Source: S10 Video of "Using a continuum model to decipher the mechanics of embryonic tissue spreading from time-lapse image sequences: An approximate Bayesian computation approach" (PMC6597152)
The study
The authors cut animal cap ectoderm from Xenopus laevis embryos at about Stage 10, culture the explants on a fibronectin-coated substrate as an in vitro model of epiboly, film them, and fit a 2D continuum mechanical model to the images using approximate Bayesian computation.

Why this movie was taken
It compares one explant from the model-building set (Explant #8, size group Ib, initial area 0.45 mm²) with a simulation using the parameter set that gave the smallest error for that explant. Left: brightfield stereoscope view from above, showing the pigmented apical surface of the epithelial layer; dark red line, simulated edge; pale yellow dots, experimental edge. Right: colour map (0 to about 2.6, pale yellow to black) of the absolute difference between experimental and simulated density ratios, each taken between the given time and 25 min later. Per-frame boundary error (D) and density ratio error (P) are printed below. Images 5 min apart; printed clock 0 to 570 min. Scale bar 500 µm. No fluorescent marker.

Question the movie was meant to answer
How do the explant's edge and internal density change over time, and how closely does the simulation match them?

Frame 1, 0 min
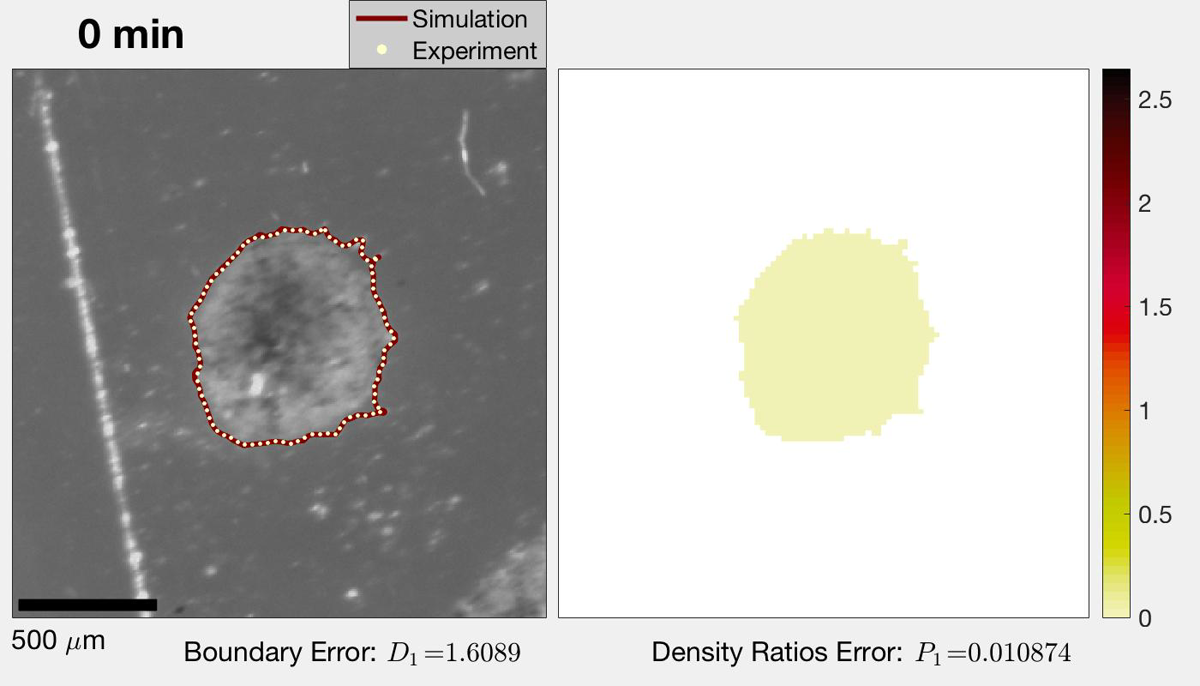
The explant is a piece of *Xenopus* gastrula ectoderm, normally the tissue that thins and spreads to cover the embryo during epiboly. An epithelial layer, joined by tight and adherens junctions, faces us with its pigmented apical surface. Beneath it, out of view, lie deep mesenchymal cells. In other work deep cells intercalate radially toward the superficial layer, so the tissue gains area as it thins; adhesion to fibronectin and chemotaxis have both been proposed as the drive [PMC4865533]. On this substrate, spreading should depend on traction at the margin, adhesion, and the sheet's elasticity and contractility, which resist stretching. The model reduces these to a 2D continuum, and the experiment asks whether it reproduces both the advance of the edge and the internal changes in density.

At 0 min the tissue is still compact, roughly 700–800 µm across, with small corners along its margin that are probably left from cutting. Pigment is patchy and darkest near the middle, but darkness alone does not measure cell density. The simulated and experimental edges coincide because the simulation starts from this outline, so their match is not yet a test. The density map is uniformly pale (P = 0.011), but its scale runs to 2.6 and its palest shade covers differences up to about 0.04. A mismatch of a few percent, as large as the density change a slowly spreading tissue might show in 25 min, would not appear. The map therefore rules out only gross disagreement.

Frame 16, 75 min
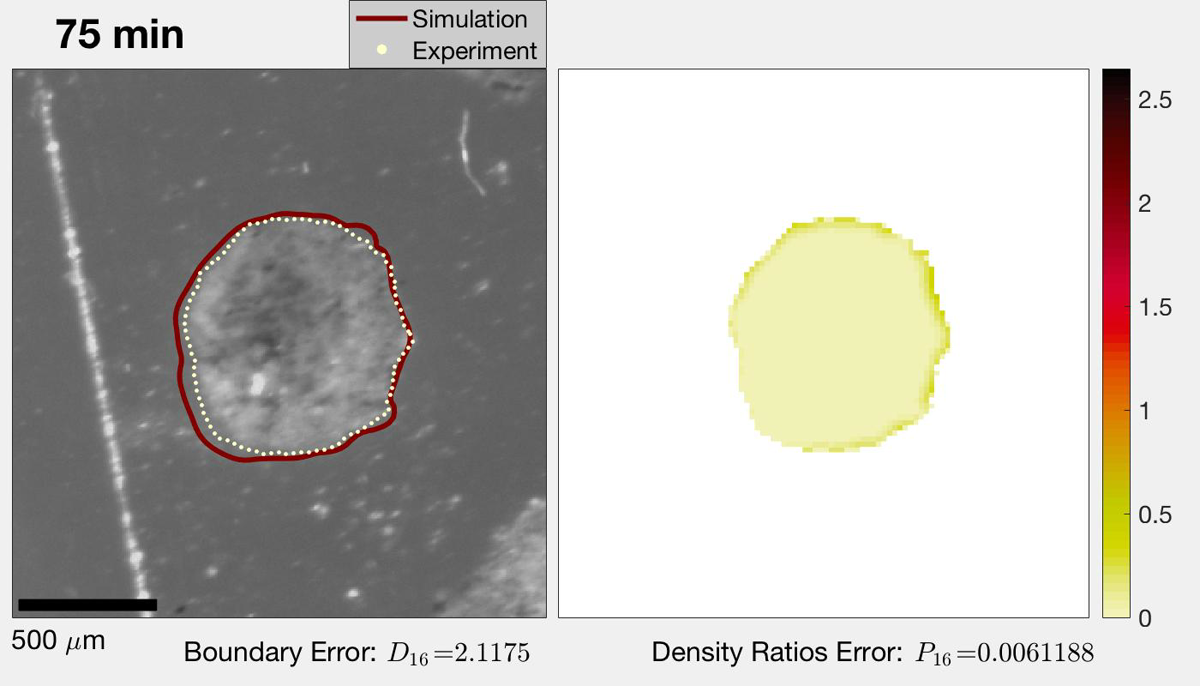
The explant has begun to spread: its margin has moved outward all round, by only 10–15 µm at the lower left but 60–80 µm at the pointed side and upper right, adding about a fifth to its area. That averages about 0.5 µm/min, consistent with margin cells crawling on fibronectin and pulling a cohesive sheet. The dark central pigment has become paler and more dispersed, as expected if apical surfaces are stretching, although pigment is only an indirect guide.

The tissue also smooths its outline. The small cut corners are absorbed, probably by tension along the margin and by cells filling the notches, though one blunt point persists. The simulation instead turns these corners into rounded lobes and runs ahead of the real edge, most clearly at the lower left. More than half of its lead in area opens within 15 min: the model spreads at once, while the tissue starts slowly, perhaps because real cells need time to build adhesions. Boundary error dips to 1.28 at 15 min and then climbs to 2.12 as the lead grows. Mapped density differences appear in a thin rim. The interior stays in the palest shade, which shows no large disagreement but cannot resolve a few percent.

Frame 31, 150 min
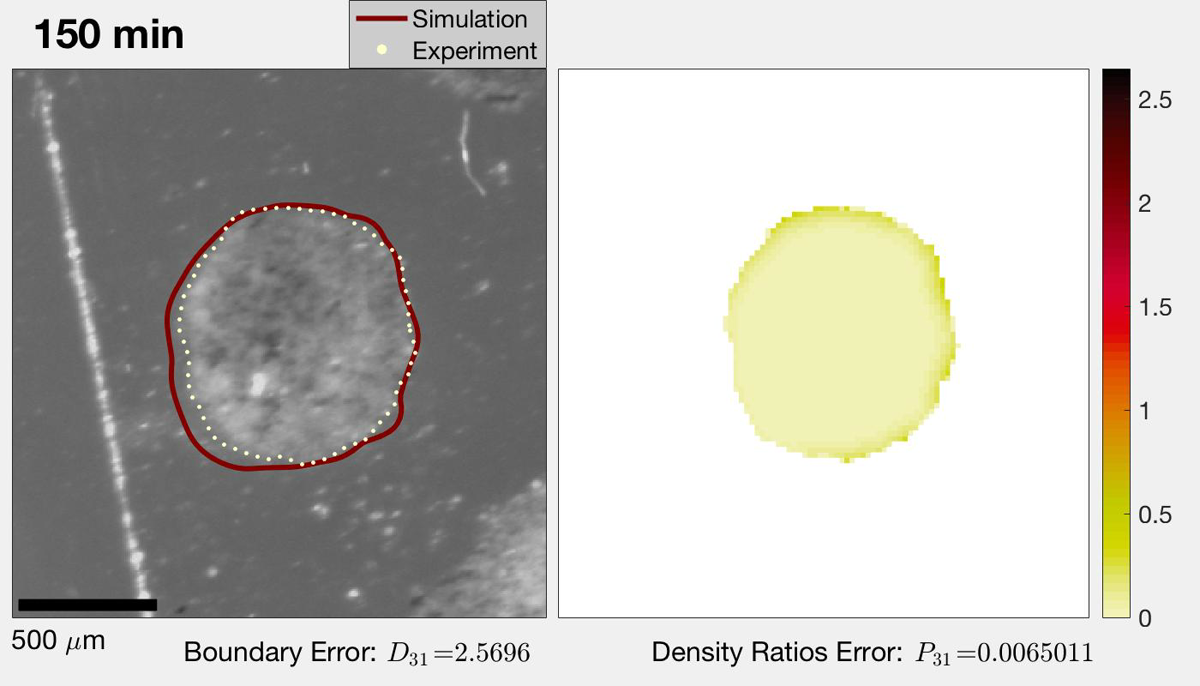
The explant keeps spreading as a cohesive sheet, but unevenly. The traced top advances about 40–55 µm and the bottom about 25 µm, while the left margin gains about 20 µm and the tip of the old point almost nothing. Area rises perhaps another 15%. The pigment mottling keeps its relative arrangement and drifts outward, much of it by about 10–20 µm, so the interior is being stretched and not only the edge. Margin traction on connected tissue would do this, although crawling by hidden deep cells could contribute. The bright patch does not join this drift, so it is probably a reflection or debris and not part of the tissue.

The last blunt point is now nearly gone because its flanks advanced faster than its tip. Tension along the margin would do this, as would cells crawling into the concave flanks.

The simulation expands more evenly, so its lead over the trace grows on the slow left and lower left, to roughly 50–65 µm, while it nearly matches the top. Boundary error rises to 2.57. A faint strip, slightly brighter than bare substrate, lies outside the trace there, so a thin real margin may be missed and the lag overstated. Otherwise local differences in adhesion or deep-cell activity could explain it. The density error number shows no clear trend (P = 0.0065), and mapped differences stay at the rim.

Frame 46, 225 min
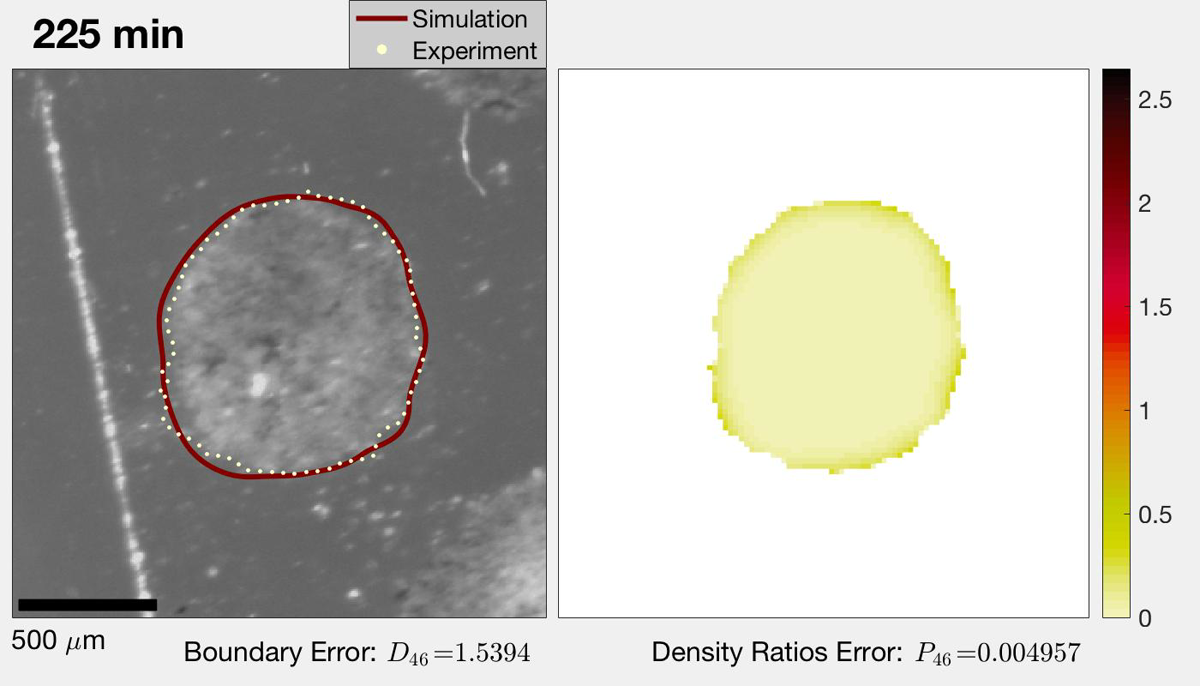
The ectoderm continues to spread as one sheet. Its traced area rises about 20% to 0.75 mm², near two thirds above its starting size, but nearly half of that gain comes in one 5 min step of the trace. The dark pigment near the middle becomes paler and more broken up, and pigment farther out drifts outward, much of it by 10–20 µm. This fits apical surfaces stretching as the tissue thins, probably helped by unseen deep-cell intercalation.

The left margin, previously slow, gains about 35–40 µm by the trace and the lower left more; the right gains about 10–50 µm, and the last blunt point is absorbed. The simulated edge advances steadily by about 30 µm, so the traced tissue catches up on the left. Most of this catching up is not a surge in spreading. Boundary error climbs to 2.85 at 175 min and falls to 1.57 at 180 min, while the tissue itself looks the same; a faint strip outside the old trace was already visible before the step. The trace probably now includes a thin margin that it had missed, so the earlier left-side lag was overstated and the case for poor local adhesion is weaker.

The density error number falls to 0.005, mostly with the same change of trace, while the mapped rim grows slightly stronger. The number therefore seems to follow outline mismatch more than better agreement inside the tissue.

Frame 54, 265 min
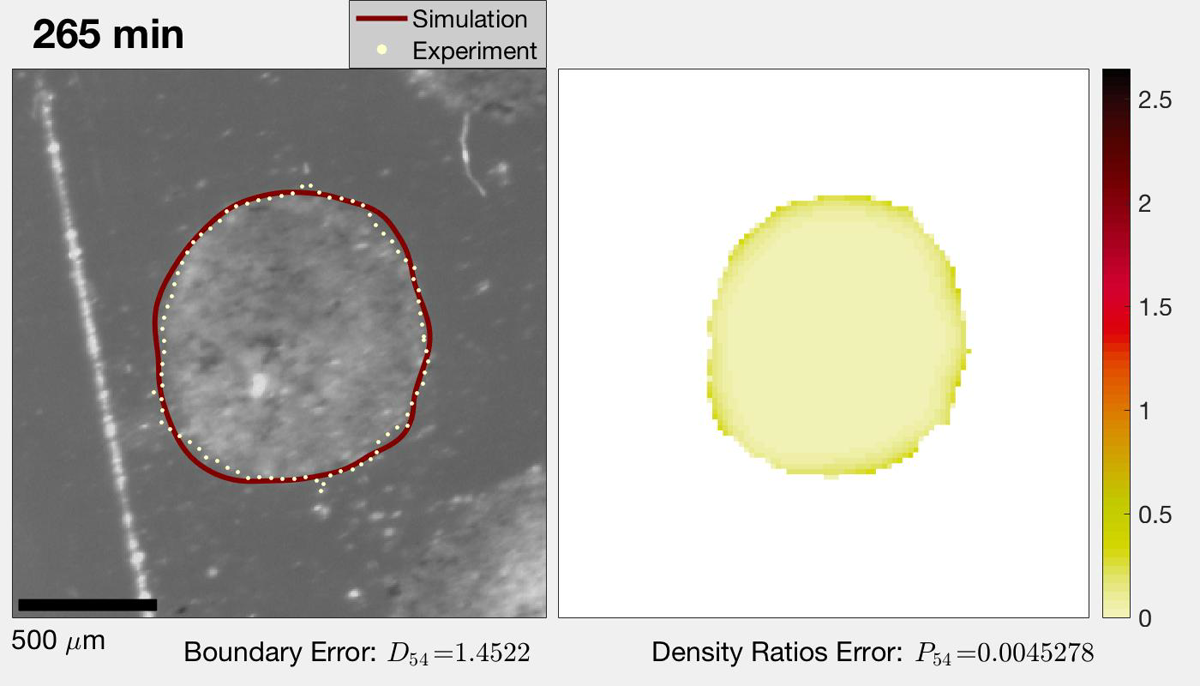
The ectoderm goes on spreading slowly and now almost evenly. Most of the margin advances about 15–25 µm in 40 min, roughly 0.5 µm/min, adding perhaps 7% to the area. This is close to the earlier average pace, so margin traction still appears to outweigh the sheet's resistance to stretching, with no sign of a plateau. Pigment inside moves with it: a dark patch near the left margin travels outward about 18 µm, as far as the nearby simulated edge, and much of the outer mottling shifts 5–20 µm. Neighbouring cells therefore probably remain together while the whole sheet is stretched. The bright patch stays fixed as pigment passes outward, so it does not track the tissue.

The lower-right margin becomes more smoothly rounded, whereas the simulated edge keeps a shoulder there. Edge tension or local crawling, perhaps incompletely captured by the model, could explain this. The few traced points outside the top, bottom and left margins probably mark debris, not protrusions.

Boundary error only fluctuates (1.45–1.62), with the simulation still slightly ahead on the left. The density error number eases to 0.0045 although the mapped rim does not weaken, so the fall is not evidence that internal density is better matched.

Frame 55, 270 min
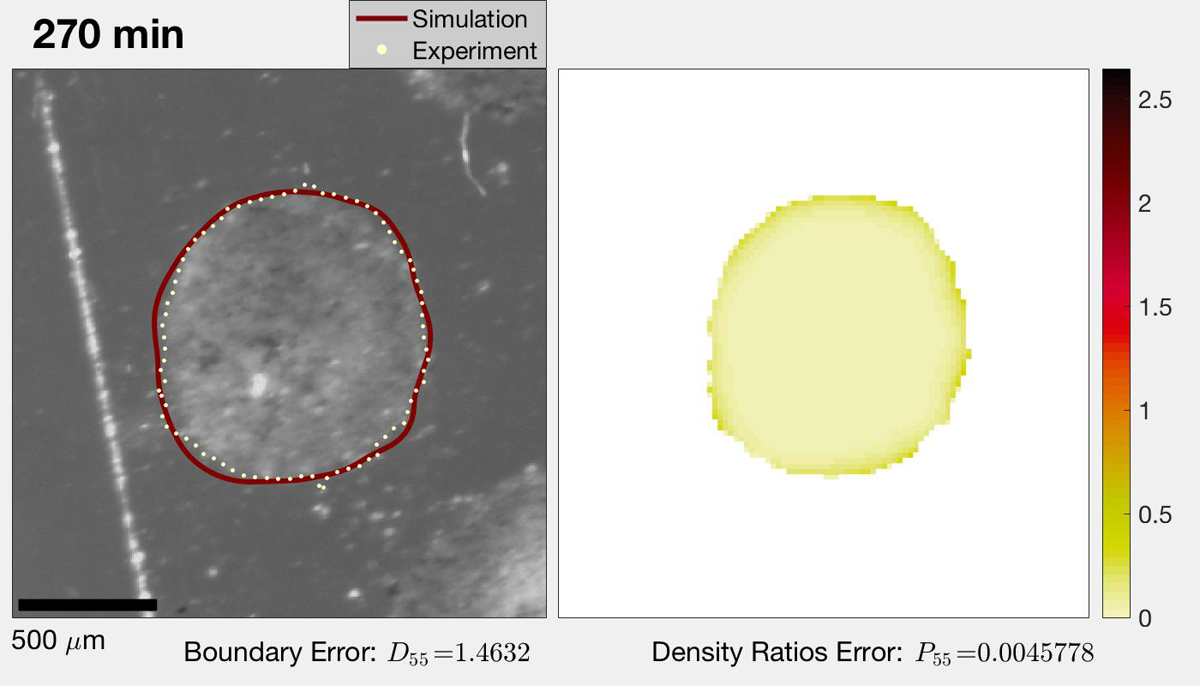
The explant shows no resolvable spreading in these 5 min, which is what its slow pace predicts. At about 0.5 µm/min, margin cells would advance only 2–3 µm, less than the tracing scatter. The pigment mottling also shows no visible shift, so nothing suggests tearing, sudden recoil or rapid cell rearrangement. The sheet probably remains under steady tension, with slow crawling at the margin working against its resistance to stretching. The tissue darkens slightly, but the bare substrate darkens with it by about 7%, so this is a change in lighting and not in pigment or thickness.

One traced point outside the left margin shifts inward by roughly 20 µm without matching tissue movement. This supports the earlier view that such points reflect debris or tracing errors, although a thin, faint protrusion retracting cannot be excluded.

The simulated edge still leads slightly along the left and lower left. Boundary error (1.45 to 1.46) and density error (0.0045 to 0.0046) are essentially unchanged. Successive density comparisons share 20 of their 25 min, so their similarity adds little new evidence for the model.

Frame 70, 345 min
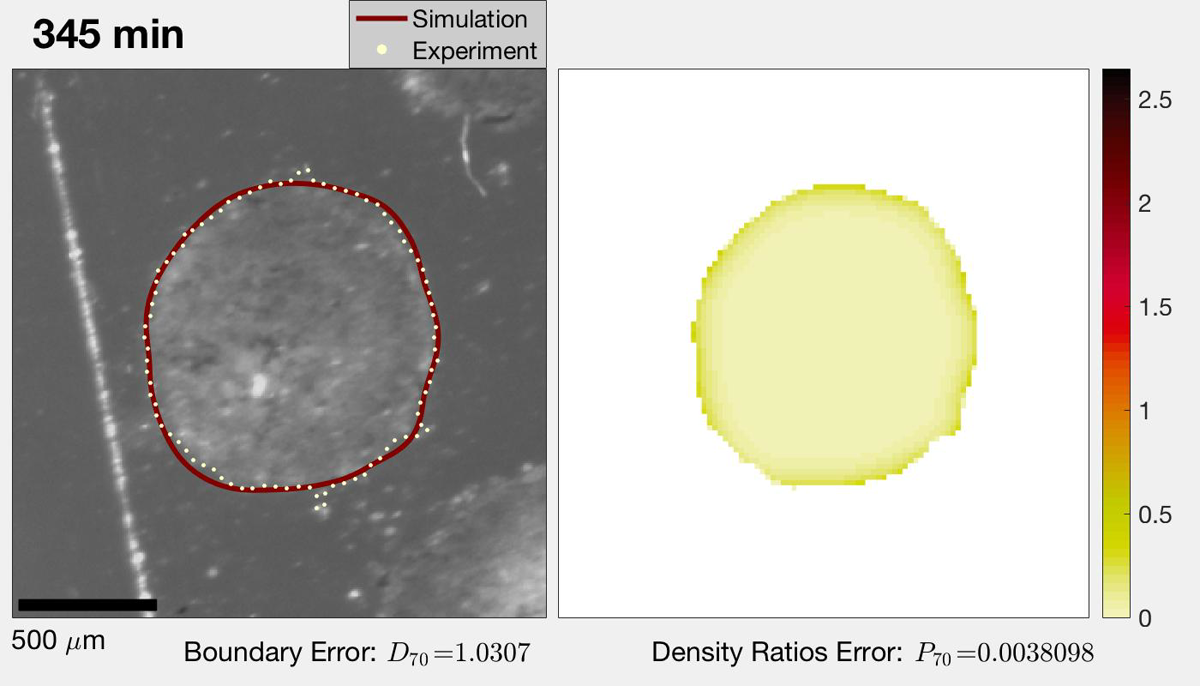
The ectoderm keeps spreading without slowing: most of its margin advances about 30–35 µm in 75 min, and the left side about 60 µm, adding roughly 15% to the area. Traction at the margin therefore still exceeds the sheet's resistance to stretching. Pigment in the outer part of the sheet moves outward by about 10–30 µm, and the dark patch near the left margin by about 30 µm, with smaller shifts nearer the middle. Displacement that grows with distance from the centre is what stretching throughout a connected sheet would give, perhaps helped by unseen radial intercalation of deep cells. The bright patch and several specks stay exactly where they were, so they are not carried by the cells.

The left and upper-left margins now catch up with the simulation, which advances about 30 µm, leaving a clear lag only at the lower left. Boundary error falls from 1.46 to 1.03, mostly after 305 min. Delayed adhesion or slower early crawling there could explain this, though improved tracing of a thin edge may contribute.

Stray points above and below lie by stationary bright specks, strengthening the debris explanation. The density error number drifts down to 0.0038 as the outlines converge, yet the mapped rim becomes stronger. It therefore says little about the interior, where the map shows no large disagreement.

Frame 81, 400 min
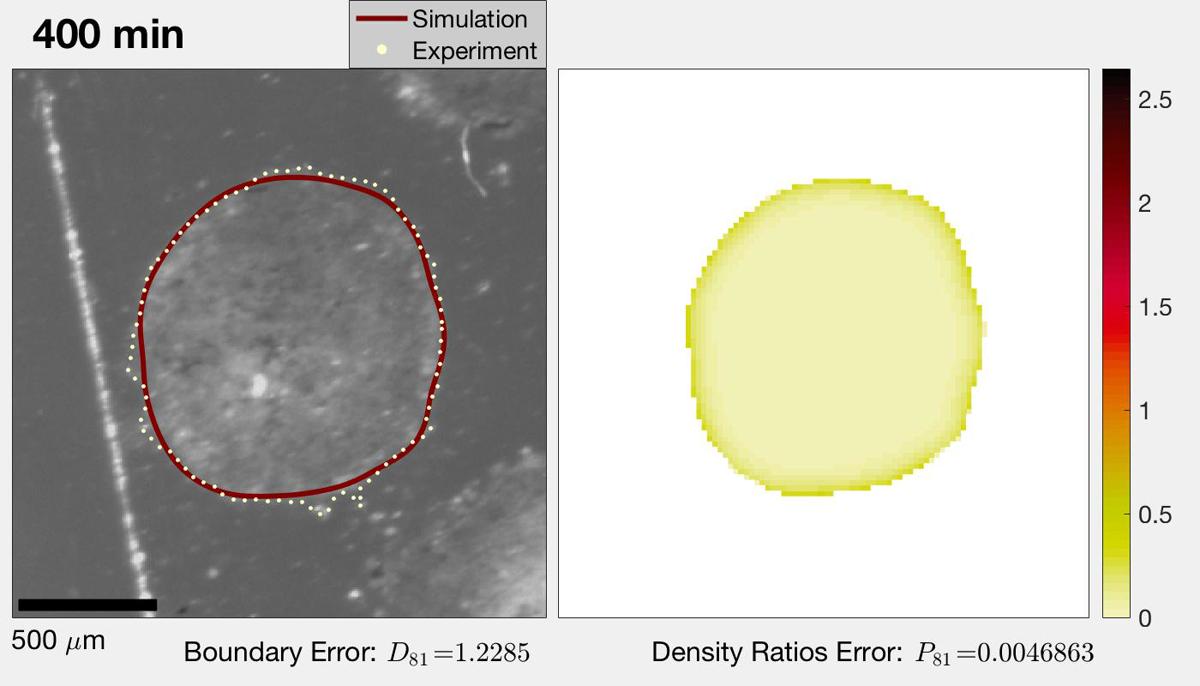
The ectoderm still spreads without a plateau, adding about 15% in traced area over 55 min, although a third of that comes in one step of the trace, and it now overtakes the model. The simulated edge advances about 20–25 µm all round, while the traced tissue gains about 35–50 µm at the top and bottom. The lower left closes its lag, which fits late but effective crawling there better than permanently poor adhesion, although the trace step contributes. Pigment in the outer sheet moves outward by about 10–30 µm and keeps its pattern, so the sheet probably remains connected, with margin traction thinning it outward.

Boundary error reaches 0.93 at 370 min, then rises to 1.23 because the traced edge now lies outside the simulation in places. Most of this comes between 385 and 390 min, when bulges up to 45 µm appear at the left and bottom. Normal crawling is too slow for that, so tracing probably captured debris or a thin margin; sudden protrusions are possible but not resolved. The density error number rises with it, to 0.0047. The mapped rim strengthens only slightly, so this rise too probably reflects the outline more than a change inside the tissue.

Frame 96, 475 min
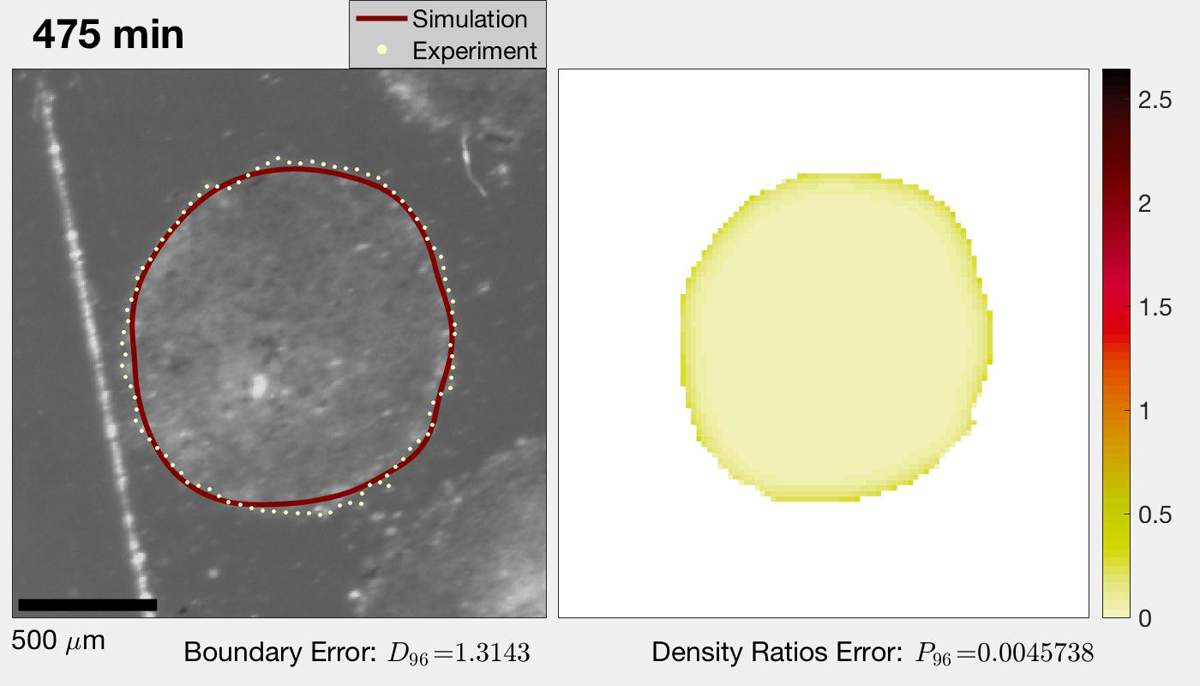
The ectoderm still crawls outward without a plateau. Most of the margin advances about 20–40 µm in 75 min, near 0.4–0.5 µm/min, bringing the traced area to about 1.2 mm², some 2.6 times its starting size. Such steady spreading implies that resistance does not build up enough to stall the margin. Deep-cell intercalation or junction remodelling may be relaxing the stretched sheet, but neither is visible. Pigment in the outer sheet drifts outward with the margin, much of it by 10–35 µm, without gaps, so the tissue remains coherent while it stretches. The bright patch still does not move with it.

The lower bulges hardly move while the neighbouring margin catches up, which favours adhering debris over protrusions. The upper-left margin likewise reaches bright specks, giving a brief kink in the trace.

The simulation gains about 30 µm, so the real edge now lies slightly outside it along much of the top, left and bottom. Boundary error creeps from 1.23 to 1.31, perhaps because fixed parameters cannot capture slow early and faster later spreading. The density error number stays near 0.0046; mapped differences are still greatest at the rim but begin to weaken in the last 5 min.

